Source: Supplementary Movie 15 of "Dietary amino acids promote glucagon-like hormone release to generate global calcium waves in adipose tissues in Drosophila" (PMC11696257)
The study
The authors film calcium in Drosophila fat body (the fly's fat- and liver-like tissue) and ask which signals control it. One part asks which amino acids, if any, make the larval brain preparation release adipokinetic hormone (AKH), a glucagon-like peptide.

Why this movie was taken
Brains from third-instar larvae were incubated for 1 h in HL6, an amino-acid-free saline, plus one amino acid (5 mM). This brain-conditioned medium was put on separately dissected third-instar fat bodies, so the fat serves as the readout. Fat cells express the calcium sensor GCaMP5G (Fb>GCaMP5G), shown in false colour: dark blue and purple are low signal, red to orange, yellow and white are high. Four panels, each a different sample: Phe+ (phenylalanine) top left, Leu+ (leucine) top right, Thr+ (threonine) bottom left, Met+ (methionine) bottom right. Cells damaged in dissection can stay constantly bright. The clock runs 00:00 to 03:00, probably min:s, about 10 s per frame; whether 00:00 is the moment of medium addition is not stated. Scale bar probably 50 µm (from the matching figure).

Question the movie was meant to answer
Does fat body calcium activity over time differ with the amino acid given to the brains, and if so, where and how?

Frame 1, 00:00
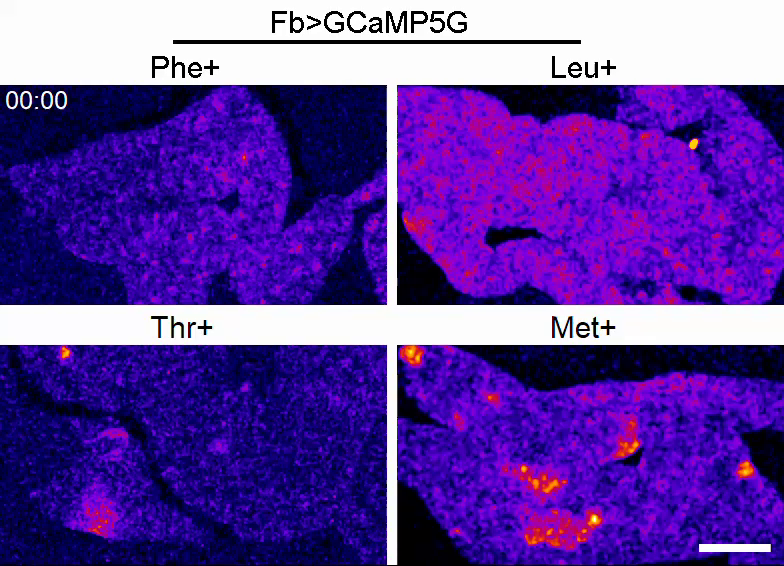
The fat body is a sheet of large, lipid-filled cells that stores and releases fuel, and here it serves as the detector for whatever the brains secreted. In the larva, AKH is made by neuroendocrine cells of the corpora cardiaca, in the ring gland attached to the brain (PMC8733639). From other work, AKH binds its G-protein-coupled receptor on fat cells, raising cAMP and releasing calcium from the ER through IP3, with store-operated entry sustaining it; this promotes fuel mobilization. Gap junctions can couple fat cells, so calcium rises may spread as waves. The test is whether Phe, Leu, Thr or Met makes the brain preparation release enough signal to drive such activity, although the leftover amino acid also reaches the fat directly.

At this moment most cells look quiet. GCaMP5G is low and fairly even across Phe+ and most of Thr+, where one patch at the outer edge of a small lobe is moderately raised and one smaller, brighter spot sits in the larger sheet. Leu+ cells share a higher but uniform baseline, which may reflect sensor expression or tissue thickness rather than more calcium. Met+ tissue has several cell-sized patches of high calcium, some along edges and gaps. The bright spots and patches could be active or dissection-damaged cells; only their behaviour over time can tell.

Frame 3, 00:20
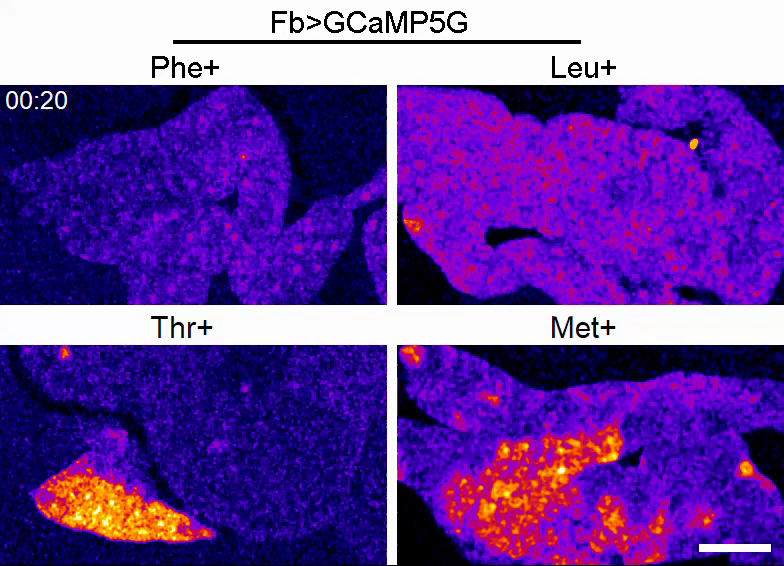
Calcium waves are now spreading through the Thr+ and Met+ fat bodies, while Phe+ and Leu+ cells stay at baseline. In Thr+, the faint edge patch was the start of a wave: calcium rises steeply there within 10 s, then recruits neighbours until most of that small lobe is high by 00:20. The advance is a few µm/s if the scale is 50 µm. The larger sheet across the gap stays quiet, which fits spread through cell contacts, probably IP3 or calcium passing through gap junctions and triggering ER release in the next cell; a locally released messenger is also possible.

In Met+, the central patches join into one active domain that extends toward the tissue edge and the internal gap, and separate foci appear beside it. Those central cells were therefore active, not damaged. The unchanging spots at the edges look more like injured cells. AKH release could explain both responses, but direct amino acid effects or spontaneous activity remain possible.

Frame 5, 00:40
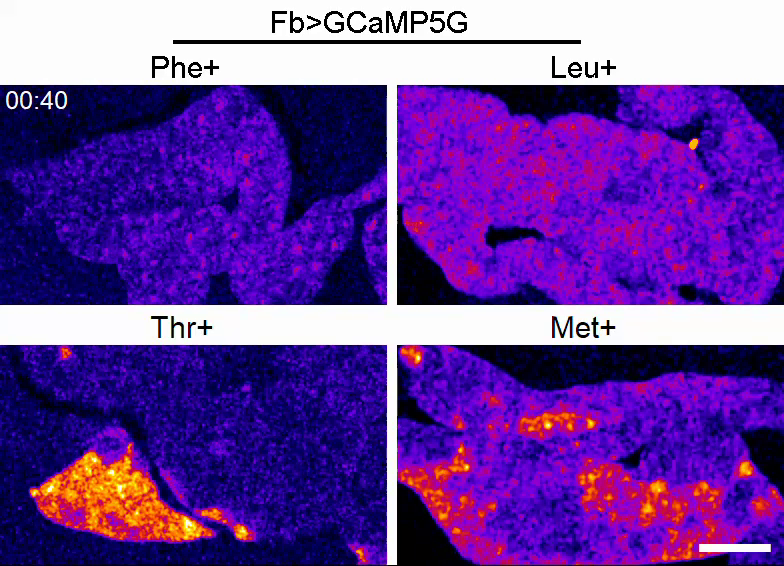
Calcium in the Met+ fat body is now travelling rather than just accumulating: cells in the middle of the domain active at 00:20 have returned to baseline, while activity has moved outward to the tissue edge, the upper strip and past the internal gap. Cells behind the front recover within about 10–20 s, probably because SERCA refills the ER and high calcium closes IP3 receptors, leaving them briefly refractory so the wave cannot turn straight back. Its fronts advance at roughly 1–1.5 µm/s (if the bar is 50 µm).

Thr+ cells hold calcium high for longer. The lobe fills almost completely, and only its outer edge, close to where the wave began, starts to dim, suggesting slower clearance or sustained entry. The gap is not a complete barrier, as my last note implied: cells on the facing margin of the larger sheet light up beside the lobe's tail, through hidden contact or a diffusing messenger. A distant focus on that sheet's edge suggests separate initiation.

Phe+ and Leu+ cells remain quiet.

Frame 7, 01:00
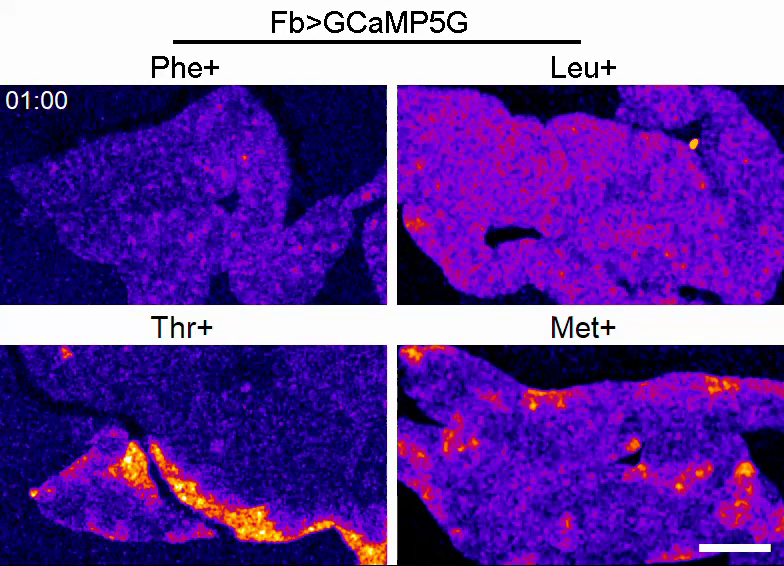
Calcium in the Thr+ fat body is handed on from the lobe to the larger sheet. The lobe's cells fall back toward baseline, leaving mainly a patch beside the gap, so their long plateau was a reversible transient lasting tens of seconds, which argues against damage or permanent calcium entry. On the sheet, activity runs both up the facing margin and along the edge, where it meets activity spreading from the distant focus. It advances at about 2–3 µm/s (if the bar is 50 µm) and hardly enters the interior. Margin cells may be better exposed to the medium, more excitable or more tightly coupled; the movie cannot separate these.

In Met+, the upper-strip wave reaches the tissue edge, a new focus appears farther along that edge, and the older domains shrink into fragments. Most of the centre remains recovered, consistent with refractoriness or a fading local drive.

Phe+ and Leu+ cells still launch no wave, although nothing here shows that they could respond to AKH.

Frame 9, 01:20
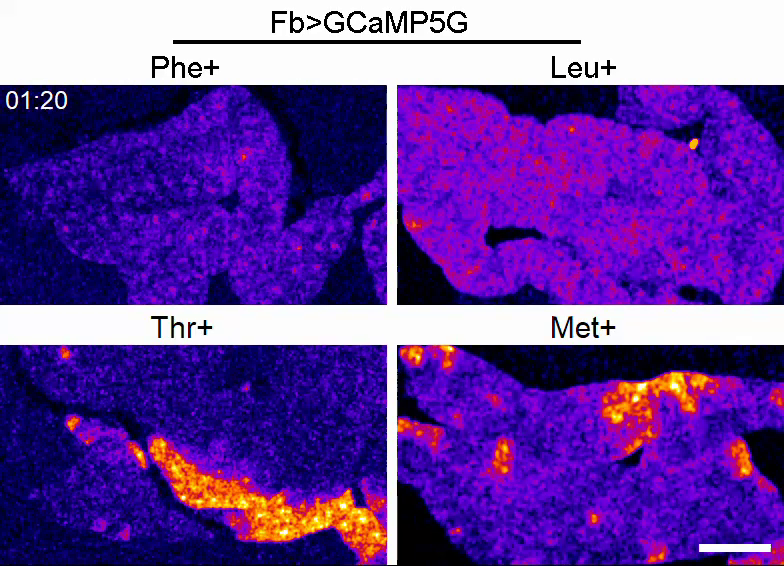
The Thr+ sheet now relays calcium inward. Its two edge activities have merged into one band, which has deepened from about 10–25 µm at 01:00 to about 25–45 µm over much of its length, so my remark that activity hardly enters the interior holds only for that moment. The inward front moves at roughly 1 µm/s (if the bar is 50 µm), slower than the run along the margin. Interior cells may be less excitable or less coupled. Margin cells stay high behind the front, repeating the lobe's long plateau, probably from continued IP3 production or store-operated entry. The lobe itself has nearly recovered, apart from its shrinking patch by the gap and a small new focus at its upper corner.

In Met+, the edge focus and the spot at the internal gap join within 10 s and fill the tissue between them, while activity below the gap fades. An isolated patch also appears in central tissue that fired at 00:20–00:30 and had returned to baseline since. Because the tissue has not shifted, this is re-excitation of the same place within about a minute, so refractoriness there is short.

Leu+ cells remain at baseline, and Phe+ cells launch no wave.

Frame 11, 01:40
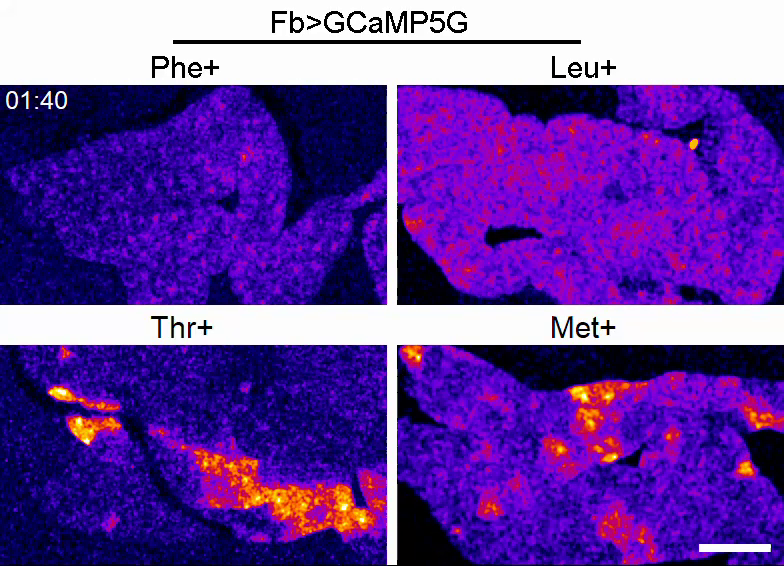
The Thr+ wave is losing its drive inward while a second relay starts elsewhere. On the larger sheet, calcium spreads at most about 10–15 µm deeper by 01:30, mainly nearest the lobe. The front then stalls at straight borders that look like cell boundaries, and the newly recruited cells fill in with a weaker rise than the margin cells showed. Behind it, the margin cells nearest the lobe fall to baseline, so their plateau also ends in recovery. Probably too little IP3 or calcium crosses into the next cells to reach the release threshold.

The small focus at the lobe's upper corner grows within 10 s, and sheet cells directly across the gap rise just after it. This second crossing strengthens the case for hidden contact or a diffusing messenger, though a shared stimulus could do the same.

In Met+, the edge domain shifts along the edge and down to the internal gap as its earlier cells recover. The isolated patch from 01:20 expands by 01:30 and then clears, leaving fragments on its flanks, while a small spot nearer the lower edge grows into a broad patch. Both behave as brief transients with local spread.

Leu+ cells remain at baseline. One roughly cell-sized area in Phe+ rises faintly, peaking at 01:30, and starts to fade without recruiting neighbours, so this tissue is quiet but not wholly silent.

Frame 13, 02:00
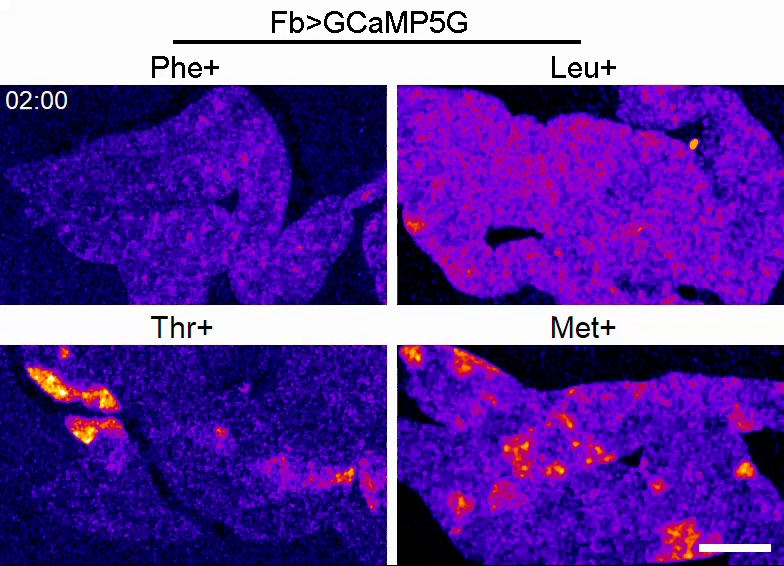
The Thr+ sheet is now clearing its calcium while its second relay matures. The large band loses more than half its area within 10 s. Margin cells recover first and the deeper, later-recruited cells last, until mainly a fragment beside the notch remains by 02:00. Recovery thus roughly follows recruitment order, but the deeper cells rise less and stay high for a shorter time than the margin cells, so the transient is not of fixed length; the signal handed inward was probably weakening as it went. Falling IP3, SERCA and plasma-membrane pumps probably end it. The stalled front does not resume as a wave, although a cell-sized spot about 20 µm beyond it fires alone at 02:00, so the interior cells can respond.

At the second crossing, sheet cells fill from a thin strip to whole cells and recruit neighbours along the gap margin. The lobe focus hardly expands, perhaps because its neighbours are still refractory from the first wave.

In Met+, the edge-to-gap column leaves the edge, passes the internal gap and breaks up in central tissue near the region active at 00:20. Most of the tissue active now has already fired and recovered once, so recovered cells can be re-excited. A new focus on the upper strip, by contrast, grows mostly in tissue that had not lit up before.

Leu+ cells remain at baseline, and the faint Phe+ rise has faded.

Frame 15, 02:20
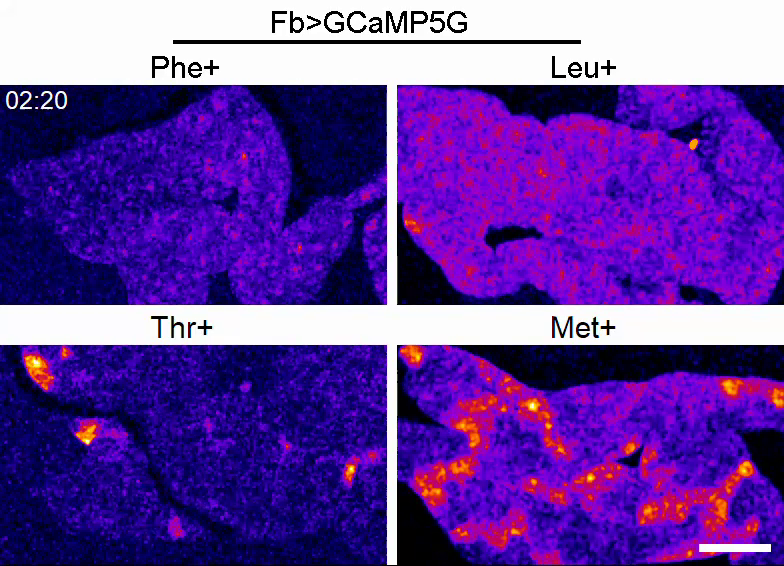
The Met+ fat body is now re-exciting across much of its area, while the Thr+ response winds down. In Met+, scattered foci grow within 10 s into winding bands at 02:20. The upper-strip focus sends a front inward that branches toward the opposite edge and the centre. Calcium near the lower edge clears while a new inner focus elongates and links to the long-bright edge spot. New foci also appear on the upper edge, and tissue around the internal gap is active again. Most of the tissue now active fired earlier and recovered in between, which supports a short refractory period and argues against my 01:00 suggestion of fading drive. The narrow bands probably mark fronts with rapid release and clearance.

In Thr+, the second crossing has travelled: sheet cells directly across from the lobe focus recover first, while cells farther up the margin, recruited later, are still high beside a shrinking lobe focus. The old band is nearly gone. One small new focus near the lobe's far end shows that initiation has not stopped entirely.

Phe+ and Leu+ cells remain at baseline.

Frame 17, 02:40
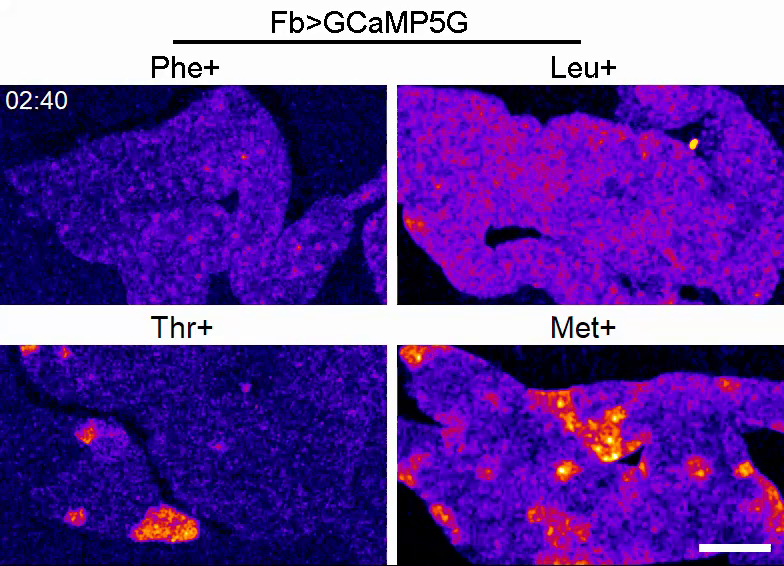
The Thr+ fat body is firing again, so my 02:20 reading that its response was winding down was premature. The small focus at the lobe's far end grows to roughly cell size by 02:30, then widens to a sharply bounded domain by 02:40, spreading about 1–1.5 µm/s (if the bar is 50 µm) and stopping at the gap for now. A separate focus appears near the lobe's outer edge, close to where the first wave began. All of this tissue took part in the first wave and has not moved, so its cells have probably refilled ER stores and left refractoriness. Meanwhile the last of the sheet's band clears, its margin patch shrinks, and the lobe's upper-corner focus slowly dims.

In Met+, most of the winding bands break up within 10 s, as expected of short transients. Activity at the upper edge and above the internal gap then joins into one strong domain, recalling the edge-to-gap link at 01:20; this may be a favoured, well-coupled route. Foci elsewhere show that initiation remains distributed.

Phe+ and Leu+ cells remain at baseline.

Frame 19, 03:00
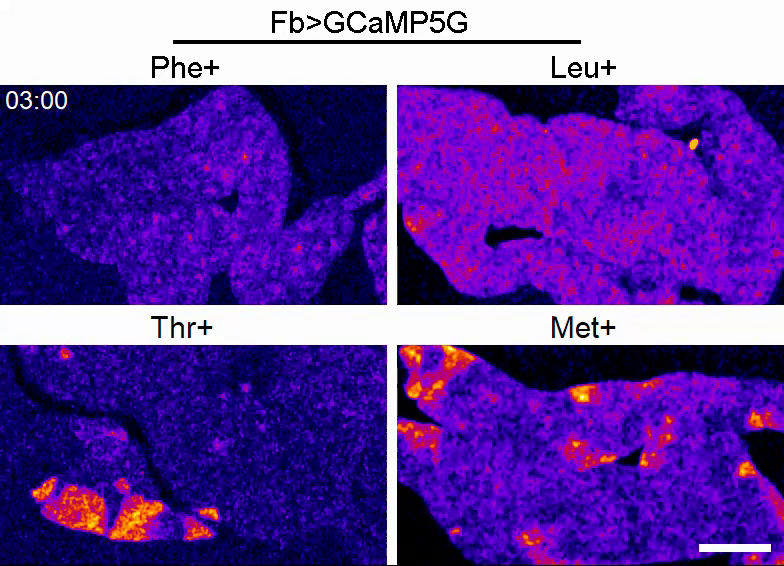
The Thr+ lobe is now mounting a second wave and passing it to the larger sheet again. The outer-edge focus grows to about cell size by 02:50, then to a broad domain by 03:00, separated from the other lobe domain by a narrow strip still at baseline. That strip fired in the first wave, so it is not a fixed barrier; the two fronts may simply not have met, or its cells may still be refractory. The other domain spreads both ways while its middle dims, and a small patch lights up across the gap, where the first handover began at 00:30. This repeats the lobe-to-sheet handover and supports recovery from refractoriness, probably under continuing IP3 production. The upper-corner focus and the sheet's margin patch fade to near baseline.

In Met+, the edge-to-gap domain breaks up within 10 s, leaving fragments around the gap. The upper strip fires again in a branching domain, while the lower half largely clears.

Leu+ cells stay at baseline throughout, and Phe+ shows only one faint, local rise. Met+ activity is widespread and recurrent, Thr+ activity more local and longer-lasting. This fits amino-acid-selective AKH release, but one sample each, without an AKH-loss or no-brain control, cannot prove it.

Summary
Larval fat cells can raise calcium locally and pass the rise to neighbours. From other work, AKH receptor signalling does this through IP3-driven ER release, sustained by store-operated entry; gap junctions probably aid spread.

With Thr-conditioned medium, an edge patch at 00:00 grew until it filled almost all of a small lobe by 00:40. The lobe then recovered while calcium passed to the facing sheet, ran along its margin and moved inward. The inward rise weakened and stalled around 01:40, and most of the band cleared by 02:00. A second relay crossed the gap from 01:30, and the lobe refired from 02:20, reaching the sheet again by 03:00.

With Met-conditioned medium, scattered foci were already bright at 00:00. Activity then travelled, broke up and restarted across the tissue, forming winding bands at 02:20 and fragments at 03:00. More than half of the tissue that fired did so at least twice, typically about 90 s apart, which fits rapid clearance and short refractoriness.

With Phe- or Leu-conditioned medium, fat cells stayed near their own steady baselines and launched no wave; one cell-sized area in Phe+ rose faintly around 01:30 and did not spread.

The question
Yes, calcium activity differs among these four samples. Thr+ fat cells make few, long-lasting, sharply bounded waves at the lobe and facing sheet margin (00:40, 01:40, 03:00). Met+ cells make brief, recurrent activity from many sites (00:40, 02:20, 03:00). Phe+ and Leu+ cells show no wave in any frame; Leu+'s higher baseline is not a response.

The movie answers the descriptive question clearly for these samples, but only partly as a test of amino acid effects. It shows one sample each, without a no-amino-acid or no-brain control. It also cannot show that AKH caused the waves, or that the quiet tissues could respond. The study's companion movies make AKH plausible: fat alone stays quiet while fat with brain makes waves (Movie 2), and with added AKH, control fat fires but AKH-receptor-null fat hardly changes (Movie 3). They do not test these amino acids.

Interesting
First, Thr+ activity appears on both sides of a visible gap (00:40, 01:40, 03:00), and the handovers at 00:30 and 03:00 begin at the same place. Hidden contact, a diffusing messenger or a shared stimulus could explain this. The repeated pairing is clear; the cause is uncertain. In the companion Movie 5, innexin 2 knockdown leaves smaller, scattered active domains rather than silence, so both coupling and other routes deserve testing. Imaging membranes in depth and separating the pieces under flow would help.

Second, Thr+ calcium stays high for about 40 s in broad domains, whereas at a given place Met+ calcium lasts about 20 s. Signal dose, IP3 breakdown or store-operated entry might differ, or simply the tissue sample. I am confident of the contrast here, but not that the amino acid causes it. Replicates, AKH dose series and Stim or SERCA knockdown would help.

Third, the Thr+ lobe fires twice, with onsets at or before 00:00 and at 02:20. The second wave starts near the lobe's far end, about 50 µm from the first origin, and only at 02:40 gains a focus close to that origin. All of the refiring tissue had fired before, so confidence in re-excitation is high; a fixed pacemaker is not supported, though parts of the edge may be more excitable or better exposed. Longer recordings with cell outlines, uniform AKH perfusion and local IP3 uncaging could test this.

